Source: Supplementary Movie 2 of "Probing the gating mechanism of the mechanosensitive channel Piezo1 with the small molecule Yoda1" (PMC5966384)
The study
The authors use Yoda1, a synthetic small molecule known from earlier work to act on the mechanosensitive ion channel Piezo1, to study how this three-subunit channel opens. They express mouse Piezo1, Piezo2 or chimeras of the two in cultured human HEK293T cells, and use calcium imaging and patch-clamp recording.

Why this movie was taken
It belongs to the description of the calcium imaging assay. The cells here express the genetically encoded calcium indicator GCaMP6m (grey, brighter when intracellular calcium rises) without added mouse Piezo1; a companion movie shows cells co-expressing GCaMP6m and mouse Piezo1. It is a single-panel, widefield epifluorescence view (20x objective according to the methods), taken at 1 frame per second for one minute (60 frames) and played at 5 frames per second. A solution with 100 µM Yoda1 (1% DMSO) is added at t = 10 s. No clock or scale bar is visible in the first and last frames.

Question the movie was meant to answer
Does GCaMP6m fluorescence in these cells change over the recording, and if so, when and in which cells?

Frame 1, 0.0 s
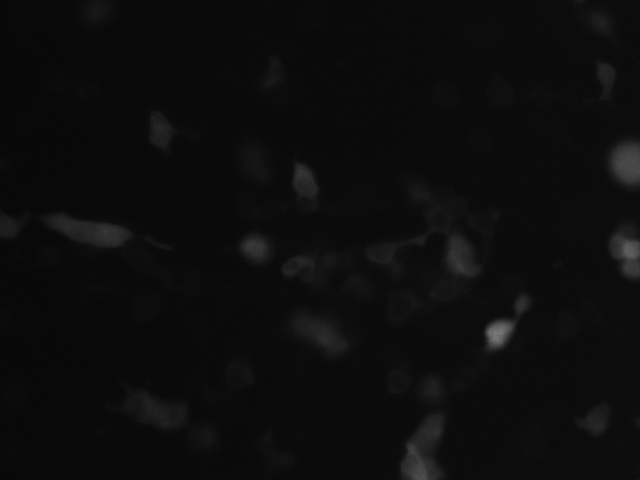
These HEK293T cells are at rest before Yoda1 arrives, and they serve as the comparison for cells given extra Piezo1. Resting cells generally hold cytosolic calcium near 100 nM, against millimolar levels outside, because pumps export calcium across the plasma membrane or load it into the endoplasmic reticulum. Opening a calcium-permeable channel such as Piezo1 would let calcium run down that gradient. GCaMP6m would report the rise, as calcium-bound calmodulin closes onto its M13 peptide and brightens the fluorophore.

No mouse Piezo1 was added here, but HEK293T cells are known to make some of their own, so Yoda1 at 100 µM tests whether that native pool, or any effect of the drug, solvent or fluid addition, moves calcium.

Most cells are dim, consistent with low calcium, and several fainter ones show a darker centre, as expected if the indicator is largely kept out of the nucleus. A few stand out, including a compact cell joined by a thin process to a small bulb, and rounded cells at the field's edge. They probably carry more indicator or are thicker, though raised calcium in stressed cells is possible; one frame cannot separate these. Each cell must therefore be judged against its own starting brightness.

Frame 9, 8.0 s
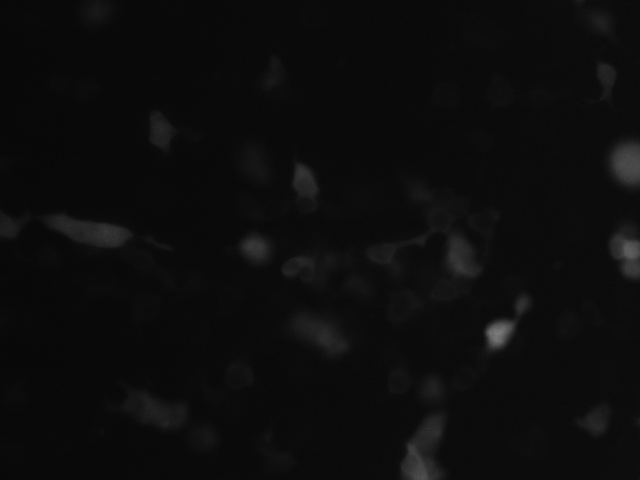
The cells hold their calcium steady through these last seconds before Yoda1: no cell visibly brightens or fades, and none changes shape. Unchanging GCaMP6m fluorescence suggests that calcium entry and removal are in balance. Any native Piezo1 is probably mostly closed, or lets in so little calcium that the pumps keep pace, though dim cells could hide small changes.

The bright compact cell and its bulb, like the rounded cells at the edge, keep their intensity, so they were not caught in the middle of a brief calcium spike. That favours more indicator or greater thickness, but sustained high calcium remains possible. Eight seconds is too short to rule out slow spontaneous oscillations. It does give each cell a flat baseline, with no obvious bleaching, against which a response after the addition at 10 s can be judged.

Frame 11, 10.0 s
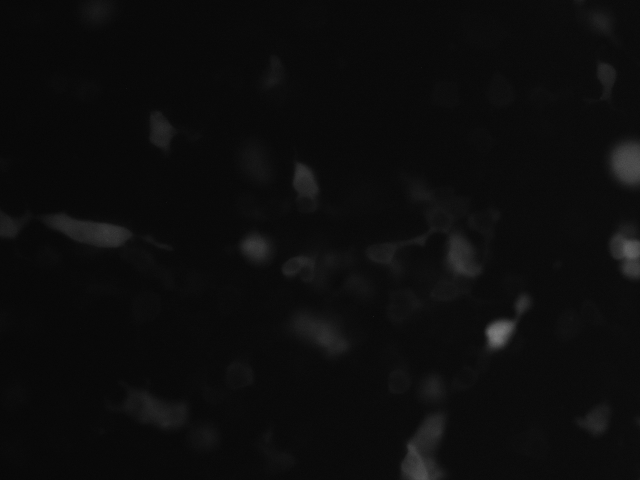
The cells still hold calcium at its resting level as the nominal moment of Yoda1 addition arrives: from 8 to 10 s no cell brightens or dims beyond the flicker between neighbouring frames, and the bright compact cell and its bulb stay steady.

This does not yet show that the cells are insensitive to the drug. The added solution must first mix through the bath and reach the cells. Yoda1 is hydrophobic and is thought to act on Piezo1 from within or near the membrane, so it probably also has to partition there before it can favour channel opening. Calcium must then enter faster than the pumps remove it. GCaMP6m itself generally responds within about a second, so delivery is the likelier source of any delay.

The cells also keep their positions and outlines, so there is no visible sign yet of a mechanical disturbance from the added fluid, which could itself stimulate native Piezo1.

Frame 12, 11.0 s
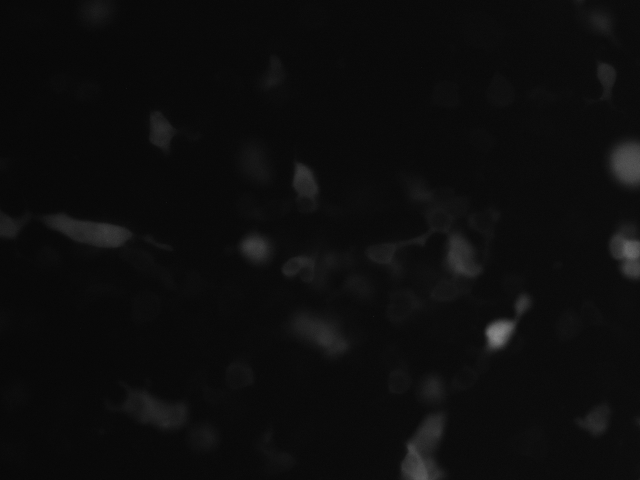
The cells probably begin to raise their calcium within a second of the nominal addition. GCaMP6m brightens in most of them at once, by a median of about 7% over a baseline that had varied by about 1%. The step is easy to miss by eye and uneven: about 12% in the bright compact cell and less in the elongated cell, while a few cells of the touching cluster do not yet change.

One second is fast for a hydrophobic drug that must mix and enter membranes, so the added fluid itself could contribute. Piezo1 is known to open within milliseconds of a mechanical stimulus, and flow could briefly open native channels. The cells show no displacement, so any force was mild. A change in how light reaches or leaves the dish during the addition could also brighten many cells together, although the cell-free background does not step up with them. One frame cannot separate these causes.

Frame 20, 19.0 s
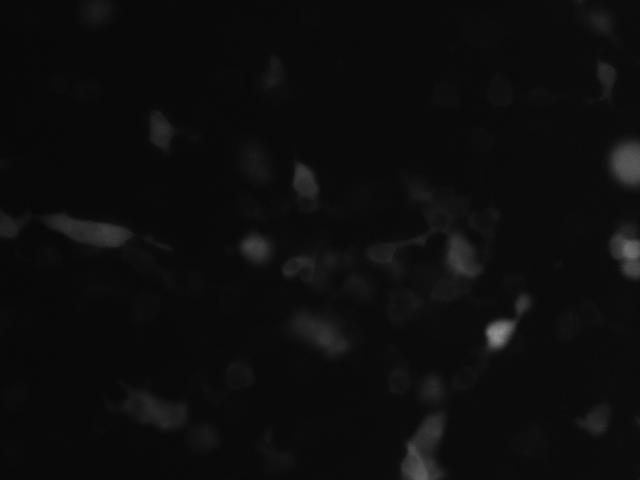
The cells now hold GCaMP6m fluorescence above its starting level, by a median of about 17% nine seconds after the nominal addition. Every cell I can follow has risen, dim or bright, and cells silent at 11 s, including part of the touching cluster, have joined. The likeliest reading is a small calcium rise shared by the field, with no wave passing from cell to cell.

The climb was interrupted by a brief dip near 13 s, when the cell-free background dimmed too, so that dip is probably an optical disturbance from the addition. Defocus would spread light without adding any, yet the field's total cell light has grown, so focus does not explain the rise.

Some of the cells' own Piezo1 may be opening. Background signals after Yoda1 in HEK 293 cells without added Piezo1 have been attributed to this native pool [PMC10952572]. ATP released by moving fluid, followed by store release through P2Y receptors, or the solvent could contribute. Cells given mouse Piezo1 in the companion movie respond far more strongly: the earliest is several times brighter within about five seconds of addition.

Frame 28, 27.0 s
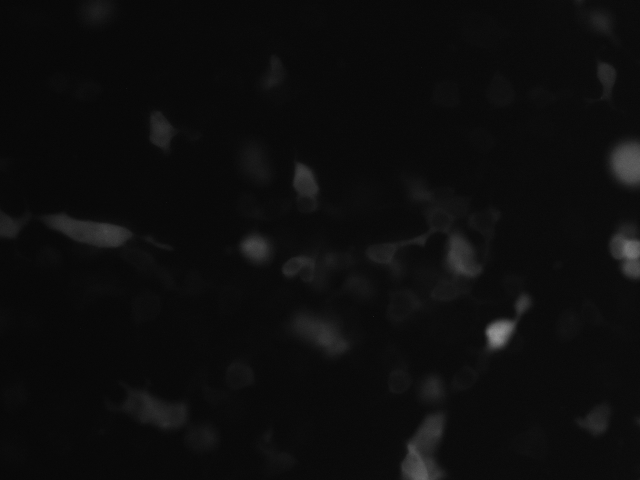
The cells keep gaining GCaMP6m fluorescence slowly, to a median of about 23% above baseline 17 s after the nominal addition. Dim clustered cells, the elongated cell and the bright cell all take part. Because the bright cell also brightens, its indicator was not saturated at the start, so its intensity probably reflects more indicator or thickness.

GCaMP6m is known to bind calcium half-maximally near 170 nM and to brighten many-fold when filled, so a rise of this size implies only a modest gain in calcium, well short of a full response. Entry through sparse native Piezo1 would fit, with pumps and buffers holding calcium near a new, slightly higher balance.

The drug or solvent might also make membranes slightly leaky. In earlier screening, vector-transfected HEK cells sometimes gave a background response to high Yoda1 for unknown reasons [PMC4456433]. Yoda1 solutions also turn opaque above about 20 µM [PMC4456433], so the dissolved dose here is uncertain.

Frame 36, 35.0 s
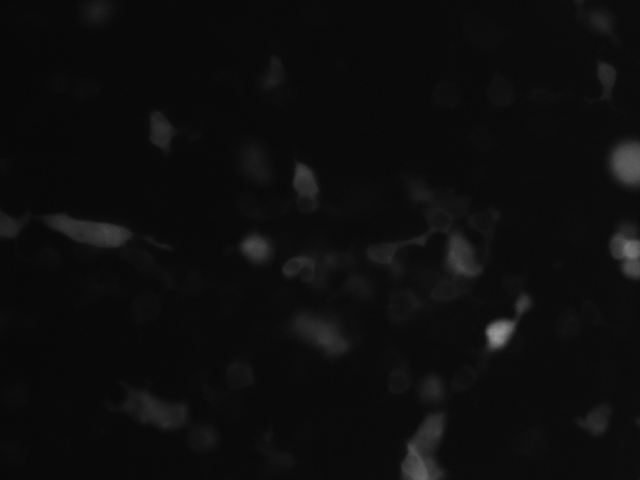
The cells continue the slow climb, reaching a median of about 29% above baseline 25 s after the nominal addition. Most lie between about 20% and 35%. One isolated, well-lit cell has gained only about half as much as its neighbours, so the rise is not the same for all. That spread favours a real cellular response over a lamp change, which would scale all cells alike, although a shared optical part cannot be excluded. Native Piezo1 probably varies from cell to cell, and so do pumping and indicator content.

The cells also keep their indicator and outlines, with no obvious swelling or sudden loss of signal. Their membranes look intact, so 100 µM Yoda1 in 1% DMSO is not acutely rupturing them. The gradual course, without field-wide flashes, resembles a small steady influx more than repeated release from stores.

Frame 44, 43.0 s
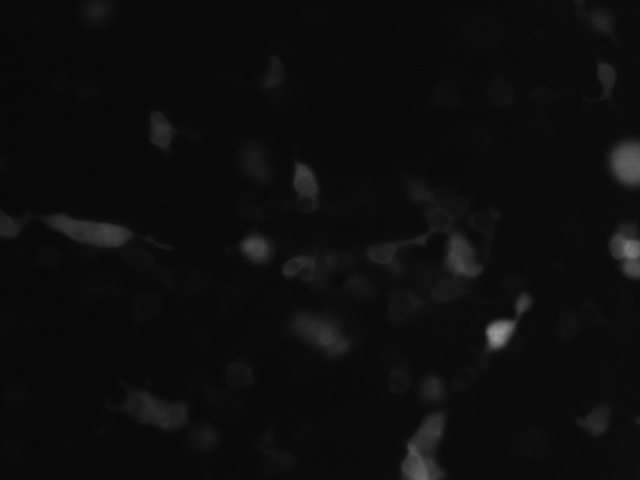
The cells now level off: GCaMP6m stays at a median of about 29 to 30% above baseline from 35 to 43 s. Entry and removal have probably come close to a new balance, since a growing leak or store-operated entry would be expected to keep lifting calcium.

Over this plateau, the bulb joined to the bright cell produces a brief signal of its own. It climbs from about 27% above baseline at 35 s to about 42% at 40 s, then falls back to about 33% by 43 s, while the cell body shows no matching peak. A thin neck could let a small compartment hold a local calcium pulse, although slight movement of the bulb could add to it. A thin process in the touching cluster is also highest around this time and then declines slightly.

Yoda1 is known to favour Piezo1 opening and slow its inactivation, so the entry should scale with channel number. A native pool too sparse for a large response would fit the small plateau.

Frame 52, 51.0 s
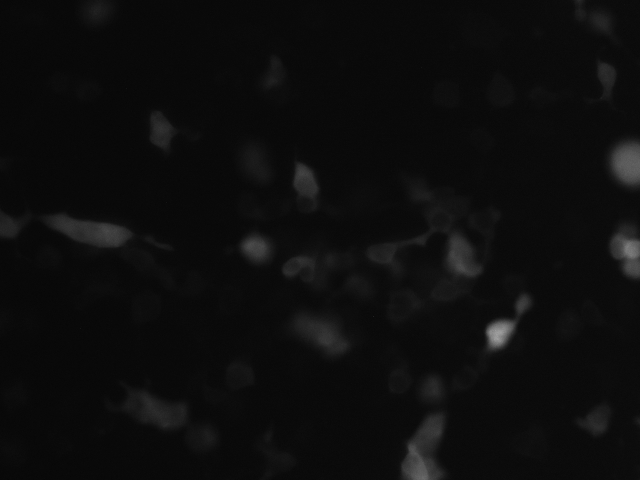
The cells make another small shared gain, mostly between 46 and 50 s, and reach a median of about 33% above their starting GCaMP6m brightness 41 s after the nominal addition. The near-simultaneous change could be slightly more calcium entry across the field, but with so many cells moving together part of it may be optical. The bulb of the bright cell has lost its pulse.

One cell at the upper edge also pushes out, or brings into focus, a small round bulb: a faint haze at 46 s becomes a distinct bulb on a short neck by 48 s, while the adjoining cell stays equally blurred. A bleb forms when the membrane lifts off the actin cortex, and calcium or osmotic stress can promote it. A process swinging into the focal plane would look similar.

Bleaching does not dominate, since the cells brighten. Some native Piezo1 may be open, but this movie cannot assign the entry to it; Piezo1-deficient HEK293T cells under the same addition would.

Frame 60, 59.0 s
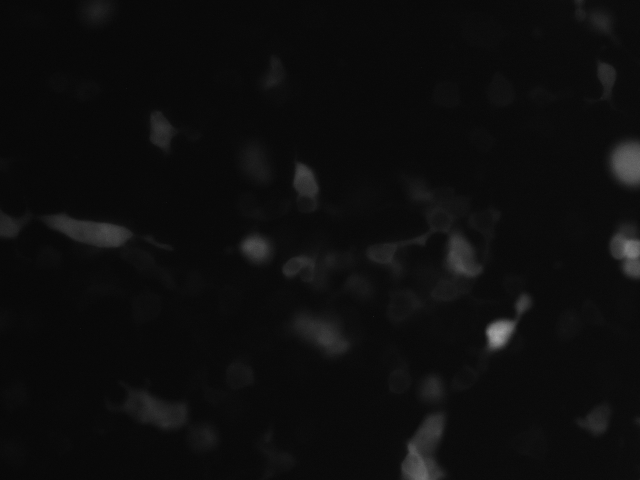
The cells end the minute with GCaMP6m about a third brighter than at the start, 49 s after the nominal addition. Nearly all share the rise, from the dim touching cluster to the bright cell with its bulb, and most lie between 20% and 42% above baseline. The bulb that appeared at the upper edge remains. The movie's answer is therefore a small, early and nearly universal increase, with no large calcium response in any cell.

In the companion movie, cells with mouse Piezo1 typically finish four to nine times brighter, starting one by one from about two seconds after addition. The large signal therefore depends on the added channel, while the small one here does not need it.

The likeliest source of the small rise is sparse native Piezo1, whose entry the pumps nearly match. Piezo1-knockout HEK293T cells were reported unresponsive to lower Yoda1 doses [PMC10741634]. Fluid force, DMSO, a pH shift acting on the indicator, or an optical change during addition could all contribute. No vehicle control is shown.

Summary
These HEK293T cells normally keep cytosolic calcium low by pumping it out or into the endoplasmic reticulum. Yoda1 is known to favour Piezo1 opening, which would let calcium in; GCaMP6m brightens when entry outpaces removal. No mouse Piezo1 was added, so only the cells' own channels could respond.

From 0 to 10 s the cells held a steady baseline, each at its own brightness. At 11 s most brightened together by about 7%. The rise reached about 17% at 19 s, 23% at 27 s and 29% at 35 s, levelled off to 43 s, then ended near a third at 59 s. No wave or large flash occurred, and no cell ruptured. The bright cell's bulb had a brief extra peak near 40 s, and a small bulb appeared on a cell at the upper edge between 46 and 48 s.

The likeliest reading is a small calcium rise, probably from sparse native Piezo1 whose entry buffering and pumping nearly match. Fluid force, solvent, pH or an optical change during the addition may contribute.

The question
Yes, but only slightly. GCaMP6m fluorescence is flat until 10 s, rises in most cells at 11 s and in nearly every cell by 19 s, and ends about a third above baseline, usually between 20% and 42%. The dim touching cluster, the elongated cell and the bright cell all take part.

The movie answers clearly that no cell gives a large response: companion cells with mouse Piezo1 typically finish four to nine times brighter. The change here is hard to see by eye, which fits the authors' description of no significant calcium signal. It answers only partly whether the small rise is all calcium. Its sudden shared start resembles an optical effect, but total cell light grows, the cell-free background does not rise with it, and cells differ in size of response. A vehicle addition and Piezo1-knockout cells would settle the cause.

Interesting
First, faint cells often have a dark centre, whereas several brighter ones, such as the elongated cell, look filled throughout. Indicator may enter the nucleus in high expressers, which is known to alter GCaMP responses; thickness and blur could look similar. I am moderately sure of the pattern, less of the cause. A nuclear dye with confocal imaging, then ionomycin, would test it.

Second, the brightest compact cell stays joined to a small bulb by a thin neck. The bulb peaks about 42% above baseline at 40 s and falls back while the body does not, suggesting a partly isolated calcium compartment; movement could add to it. It may be a retracting process, a large bleb or a late division bridge. The body also brightens by more than a third, so its indicator was not saturated. I am sure of the shape and fairly sure of the pulse. Membrane and tubulin stains with faster confocal calcium imaging would help.

Third, a small bulb near the upper edge goes from haze to a distinct body on a neck in about two seconds, while the adjoining cell keeps its focus. That makes a general focus drift unlikely and a new bleb or a moving process more likely; I am moderately sure. Z-stacks with a vehicle control would tell them apart.

